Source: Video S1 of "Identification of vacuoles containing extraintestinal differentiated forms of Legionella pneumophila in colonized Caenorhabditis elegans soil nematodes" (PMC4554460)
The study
The authors feed the soil nematode Caenorhabditis elegans on lawns of live Legionella pneumophila and use live imaging and electron microscopy to ask where in the animal the bacteria are found and in what form.

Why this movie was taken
It is part of the live survey of fed animals over several days. It shows part of one wild-type (N2) adult, fed L. pneumophila strain Lp02 for 2 days, anaesthetised in levamisole on an agarose pad. Single-panel differential interference contrast (DIC), greyscale; no fluorescent marker. "PC" marks the pseudocoelomic cavity (the fluid-filled body cavity); the white arrow marks the structure of interest. The scale bar (lower left) is 2 or 5 µm depending on the part; 2 µm seems likelier from the image. Frame interval and duration are not stated, no clock is printed, and many frames are repeats.

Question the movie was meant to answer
What is present at the arrowed place in the body cavity, what does it look like, and does anything in it move or change?

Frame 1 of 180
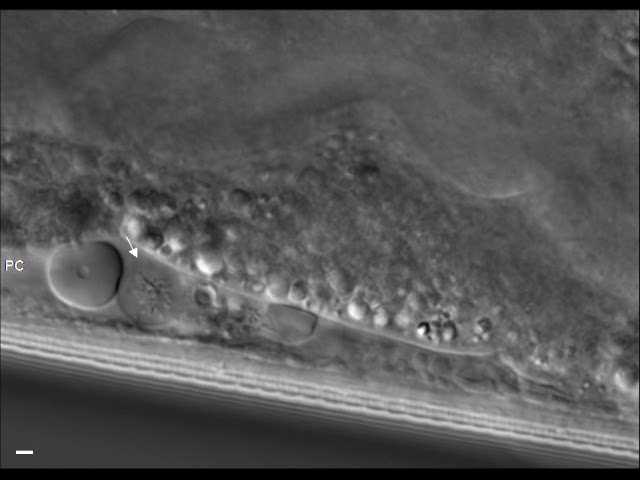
The scene is the body wall, body cavity and neighbouring intestine of an adult worm. Layered cuticle and the thin tissue beneath it face the outside. Inward lies the pseudocoelom, whose pressurised fluid bathes the organs and carries yolk and secreted proteins, with scavenger coelomocytes taking up material from it. A sharp boundary separates this cavity from tissue packed with refractile granules, labelled intestine in a wider companion film of the same animal; the granules are probably lipid droplets and lysosome-related gut granules. Swallowed bacteria are normally ground in the pharynx and digested in the gut lumen, so intact bacteria in the cavity would mean that they, or a compartment carrying them, had got past the intestinal barrier. In amoebae and macrophages, Legionella lives inside a membrane-bound vacuole; the experiment asks whether something comparable forms here.

After two days of feeding, the cavity already holds several rounded bodies. The companion film's scale fixes the bar here at 2 µm, which makes the arrowed body roughly 8 µm across. It has a faint, smooth outline, clearest toward the body wall, and encloses a loose, roughly radial cluster. One oblique line about 3 µm long, perhaps two rods end to end, runs to a dark crossing point; the other rods and specks are about 1-2 µm. That size fits bacteria in a fluid-filled vacuole, but DIC cannot exclude crystals or host debris. The neighbouring sphere, 8-9 µm wide and already dented where it meets the arrowed body, is nearly homogeneous apart from a small central spot, and could be another vacuole or a droplet. A single frame cannot show whether the contents move.

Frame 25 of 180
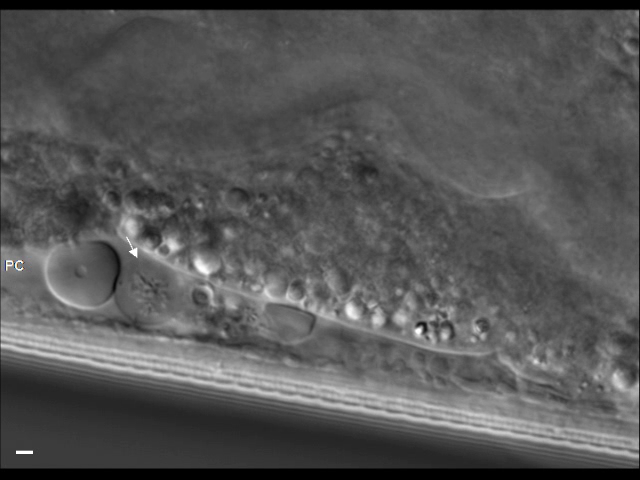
The rods inside the arrowed vacuole-like body hold their places while a small particle begins to move beside them. The oblique line, the dark crossing point where rods meet and the rods around it keep the same layout, with only small changes in contrast. Meanwhile a speck well under a micrometre across darkens in the clear zone between the cluster and the neighbouring sphere, and at the end of the interval it lies against the edge on that side. If it is inside the compartment, as it appears in this optical section, at least the outer zone is fluid enough for a loose particle to move. The central rods seem to be held, by each other or by something not seen.

The gut granules stay equally sharp, so refocusing of the whole image does not explain the speck; it probably moves, perhaps partly in depth. Brownian motion would be enough, and the speck may be a bacterium seen end-on, a fragment or host debris. The compartment's smooth boundary persists, and no rod is seen leaving it. The adjoining sphere stays pressed against it and keeps its central spot fixed. Both bodies shift together with the nearby gut granules, which indicates slight drift of the worm or stage rather than movement through the pseudocoelom.

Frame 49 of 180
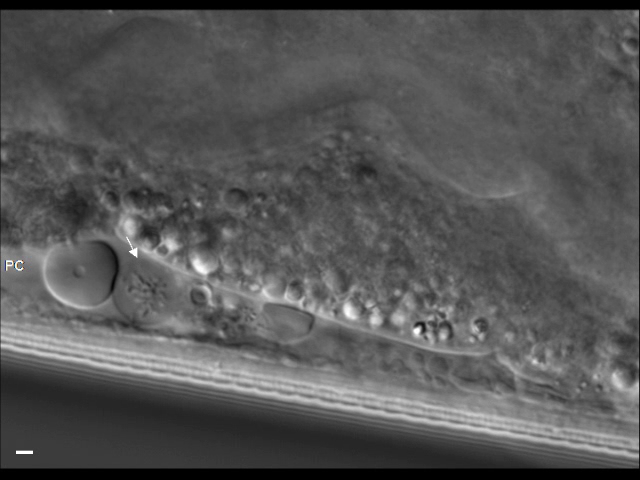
Pieces at the rim of the cluster in the arrowed body now move, while its centre stays in place. The oblique line and the dark crossing point keep their layout. On the flank facing the neighbouring sphere, a short rod becomes dark and distinct, and the separate rod below the centre, upright before, lies obliquely by the end. The lone speck keeps moving within the gap beside the sphere, away from the edge and partly back. The sphere's central spot and the larger gut granules stay the same, so neither drift nor refocusing of the whole field explains these changes. The flank rod may have tilted or moved up or down into the thin focal plane.

A cluster held in the middle with looser pieces at its edge fits best, with thermal motion moving whatever is free. This weakens the single-crystal idea but does not show that the particles are alive, since dead bacteria or debris would also jostle. Repeated images make the change look stepwise, so its speed cannot be read. No rod visibly divides, crosses the boundary or swims away.

Farther along the cavity, beside a lens-shaped body, a smaller patch of similar dark specks persists. It keeps its pattern as steadily as the gut granules do, so nothing shows loose particles there.

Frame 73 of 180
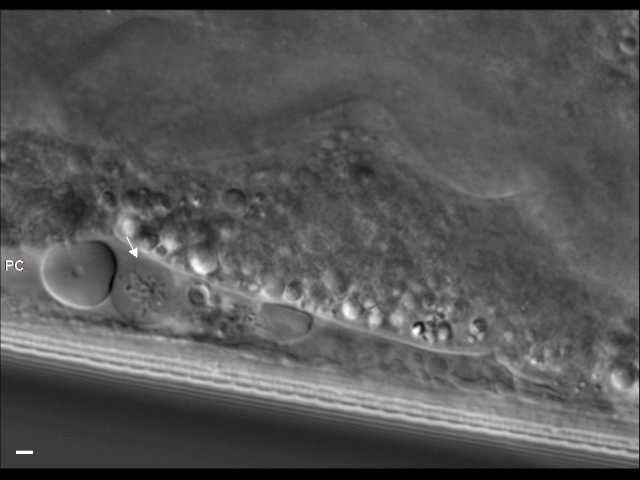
The cluster in the arrowed body keeps its central framework, and its outer pieces stay restless. The flank rod facing the sphere remains in view and becomes the darkest piece in the compartment, while the lower rod stays oblique with small changes of angle. The lone speck shifts by up to about half a micrometre between successive images and comes close to the sphere-facing edge again. Its erratic path suits a small particle diffusing in fluid, so the central rods are probably kept together by sticking to one another or to something at the centre rather than by a stiff filling of the whole compartment. This does not tell live bacteria from dead ones, and some rods may be tilting through focus.

The neighbouring sphere keeps a shallow dent where it meets the arrowed body, while the rest of its outline stays round. The two therefore probably press on each other as deformable compartments, and the arrowed body probably has a real boundary able to bear load even where its edge is faint. DIC cannot show whether that boundary is a host membrane. Both bodies and the nearby gut granules shift slightly together, so this is drift, not travel through the cavity.

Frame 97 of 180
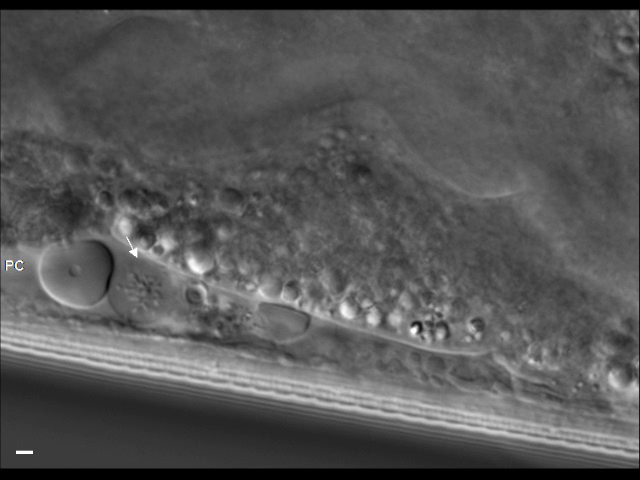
Loose pieces in the arrowed body go on moving around a central cluster that keeps its form. The dark flank rod fades and is gone by the end, the lower rod turns from an oblique rod into a faint, ring-like shape, and the lone speck changes from dark to bright while still wandering beside the sphere. Gut granules stay equally sharp, so these pieces have probably moved or tilted through the focal plane; in DIC a small particle can reverse its shading as it does so. The bright speck may also be a different particle. The oblique line and crossing point keep their layout, so the changes involve the outer pieces, not a rearrangement of the cluster. No division or clear gain in rods is visible.

The arrowed body's edge remains much fainter than the neighbouring sphere's strongly shaded rim. Because DIC responds to refractive-index gradients, the arrowed body's contents are probably close to the cavity fluid in refractive index, while the sphere is probably filled with denser lipid or protein, which could help explain its fixed central spot. Yolk is one candidate, although yolk droplets in the cavity of young adults are mostly under 5 µm (PMC9649609). The two bodies together span about 16-17 µm, whereas coelomocytes measure 10-15 µm (PMC10298762), so both could be vacuoles of one such cell only if it were swollen; no cell outline settles this.

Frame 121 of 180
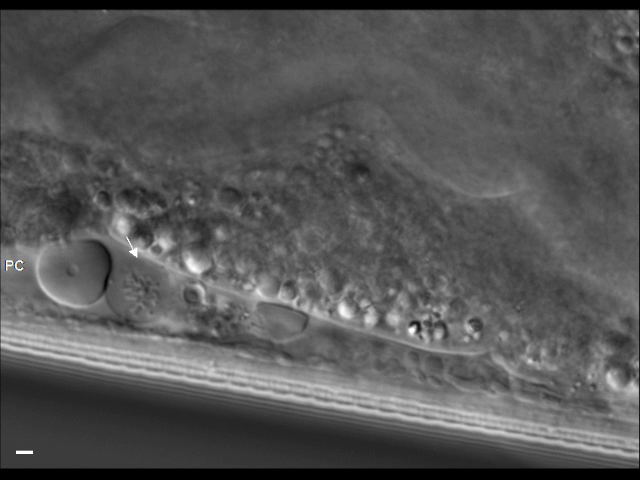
The central cluster in the arrowed body stays as it was, so its radial arrangement looks like a standing structure and not a passing one. The rods around the crossing point keep their layout. At the margin, the lower rod comes back into view as an oblique rod, the flank rod returns briefly, and a new dark dot appears low on the side away from the sphere. The bright speck moves slowly about the gap and by the end lies against the sphere-facing edge. Particles that fade and return near the same places are probably tilting or bobbing through the focal plane on a loose attachment, whereas the speck travels as if free. The neighbouring sphere's spot and dented outline hold steady apart from shared drift.

Levamisole keeps the worm's muscles contracted, and no body-wall movement is visible that could stir the contents, so thermal jostling remains the simplest cause. The drug is not expected to stop bacterial flagella. In other hosts, replicating Legionella usually lack flagella and become motile late in infection. If these are Legionella, the absence of obvious swimming among the rods therefore fits non-motile live cells as well as dead ones.

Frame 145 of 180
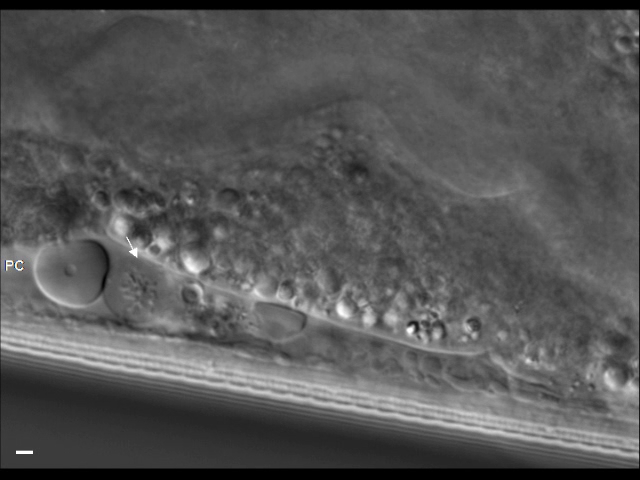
The cluster in the arrowed body remains in place and changes only in detail. The oblique line opens into two: its outer piece now stands apart from the rod that ends at the crossing point, which supports separate rods lying end to end rather than one long filament. Because they were already distinguishable as thicker and thinner parts, this is more likely a small tilt or separation than a division. The lower rod stays oblique and then blurs at the end. The bright speck lingers at the sphere-facing edge, moving only a few tenths of a micrometre per image, so it may be held briefly at the wall or simply be diffusing alongside it.

The cluster still spans only about half of the compartment's width. Free micrometre-sized rods in watery fluid would be expected to wander apart within seconds to minutes, so something probably holds these together, such as bacterial surface material or host protein. A loose speck at the margin argues against a gel stiff enough to fix everything in the compartment. Without a time scale, that remains a guess.

The faint edge suggests contents similar in refractive index to the surroundings, but does not by itself show that they are thin and watery.

The neighbouring sphere keeps its central spot and dent, and shared drift explains most of the displacement of both bodies. The specks beside the lens-shaped body stay as fixed as the gut granules.

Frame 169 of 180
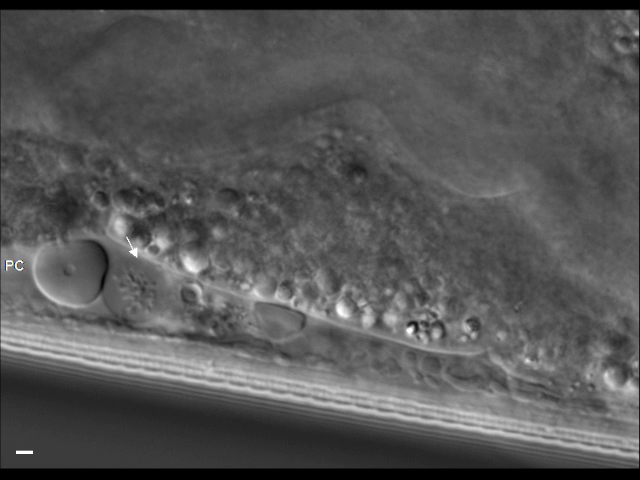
The central rods in the arrowed body stay together, and the compartment neither empties nor fills, while the lone speck makes its largest move yet. The bright speck leaves the sphere-facing edge, comes in toward the flank of the cluster, and is then found about 1.2 µm away along the flank, closer to the intestine, in the next image. A jump of that size fits free diffusion over an unknown interval, though a short swim or a second particle coming into focus cannot be excluded. The rods beside it do not follow, so the compartment has at least two kinds of content: a held cluster and something mobile. No rod visibly divides or swims off. Viability and identity remain open.

The intestine also stays stable. Its larger granules keep their places, and the thin line along its cavity-facing side, probably the basal surface with its basement membrane, remains continuous beside the arrowed body. No particle crosses it in this focal plane. If the rods are swallowed Legionella, they probably entered the cavity earlier or elsewhere, perhaps already inside a host compartment. An optical section cannot exclude a small breach out of focus, and a coelomocyte vacuole holding scavenged material remains a possible alternative.

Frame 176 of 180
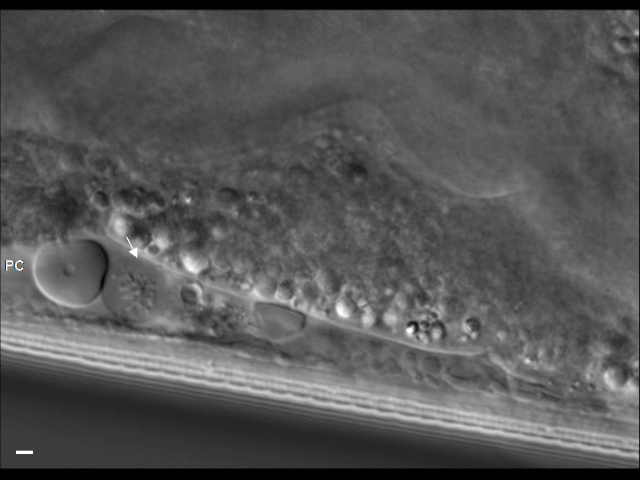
The arrowed body keeps its cluster of rods, with almost no change in this interval, which contains only one new image. The rods still radiate from the same crossing point, the bright speck stays beside the flank of the cluster, the neighbouring sphere keeps its central spot and dent, and the intestine holds its granules behind a continuous basal line. Because many images are repeats, this stillness may reflect a very short stretch of real time and does not show that motion has stopped.

Over the whole movie, the system therefore looks like a stable compartment in the body cavity with a held cluster of rods at its centre, a few outer rods that tilt in and out of view, and at least one small particle that roams near the edge. That is compatible with non-swimming Legionella in a fluid-filled vacuole, but also with dead bacteria or scavenged debris. Electron microscopy could show whether the rods have bacterial envelopes and whether a host membrane encloses them; showing that they are alive would need evidence of growth or a viability marker.

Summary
The pseudocoelom of this adult worm, fed *Legionella* for two days, holds several rounded compartments between the body wall and the granule-rich intestine. From frame 1, the arrowed compartment, roughly 8 µm across, has a smooth, faint edge and contains roughly a dozen short rods or specks in a loose, radial cluster. The centre of this cluster keeps the same layout to the end, although it alters slowly and its oblique line opens into two rods by about frame 138. The outer pieces move more: a flank rod is dark at frames 43–84 and then fades, and a lower rod turns from upright to oblique and repeatedly blurs and returns. A lone speck, clear from frame 19, roams a zone about 1 by 1.5 µm between the cluster and the neighbouring sphere. It lies against the edge at frames 25–30 and 121–126, and changes from dark to bright at about frame 85. No rod visibly divides, swims off or leaves. A held cluster in fluid, with thermal motion of loose pieces, is the simplest explanation. The neighbouring sphere keeps its central spot and dent, and the probable basal line of the intestine stays continuous in this focal plane. Real time is unknown: the 180 frames contain only about 30 different images, so no rates can be given.

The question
The movie answers this partly. The arrowed place holds a rounded, vacuole-like body enclosing bacterium-sized rods, about 1–2 µm long. The bar is 2 µm, as matching to a wider film of the same animal shows. Something in it does move: the lone speck shifts by about 0.4 µm between typical successive images and once by 1.2 µm, and outer rods tilt or pass through focus, while gut granules stay equally sharp and the sphere's spot stays fixed. The central rods hardly move. There is no clear swimming, growth, division, release or entry. DIC cannot show whether the rods are *Legionella*, whether they are alive, whether a host membrane encloses them, or how they arrived. Dead bacteria, separate crystals and scavenged debris remain possible.

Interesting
The mobile speck and the held rods share what looks like one compartment. The outer zone is therefore probably fluid, and the cluster is probably held by adhesion among the rods or to something unseen (moderate confidence). In another film of the study, the contents of an arrowed vacuole beside the gonad change strongly from one image to the next, unlike these rods; the image intervals are not stated, so the contrast is only suggestive. Timed z-stacks would show whether the speck is one free particle.

The neighbouring sphere's dent is present from the first frame and its contact side then moves by no more than about 0.1 µm, so the two bodies look to be in steady contact. Smooth rounded bodies also lie in a worm from an *E. coli* plate in a companion film, so such a sphere need not be a sign of infection (low confidence).

The tissue shift is slightly uneven: the sphere, rods and adjoining gut granules move about 1.7 µm, and the curved edge deeper in the intestine about 1.3 µm. The gut next to the cavity moves with its contents, so drift with a little rotation or stretch is more likely than the two sliding past each other.

A second patch of specks beside the lens-shaped body stays as fixed as the gut granules, so nothing shows that it holds loose particles. Fluorescent *Legionella*, a coelomocyte marker and a non-*Legionella* food control would show what each compartment is.

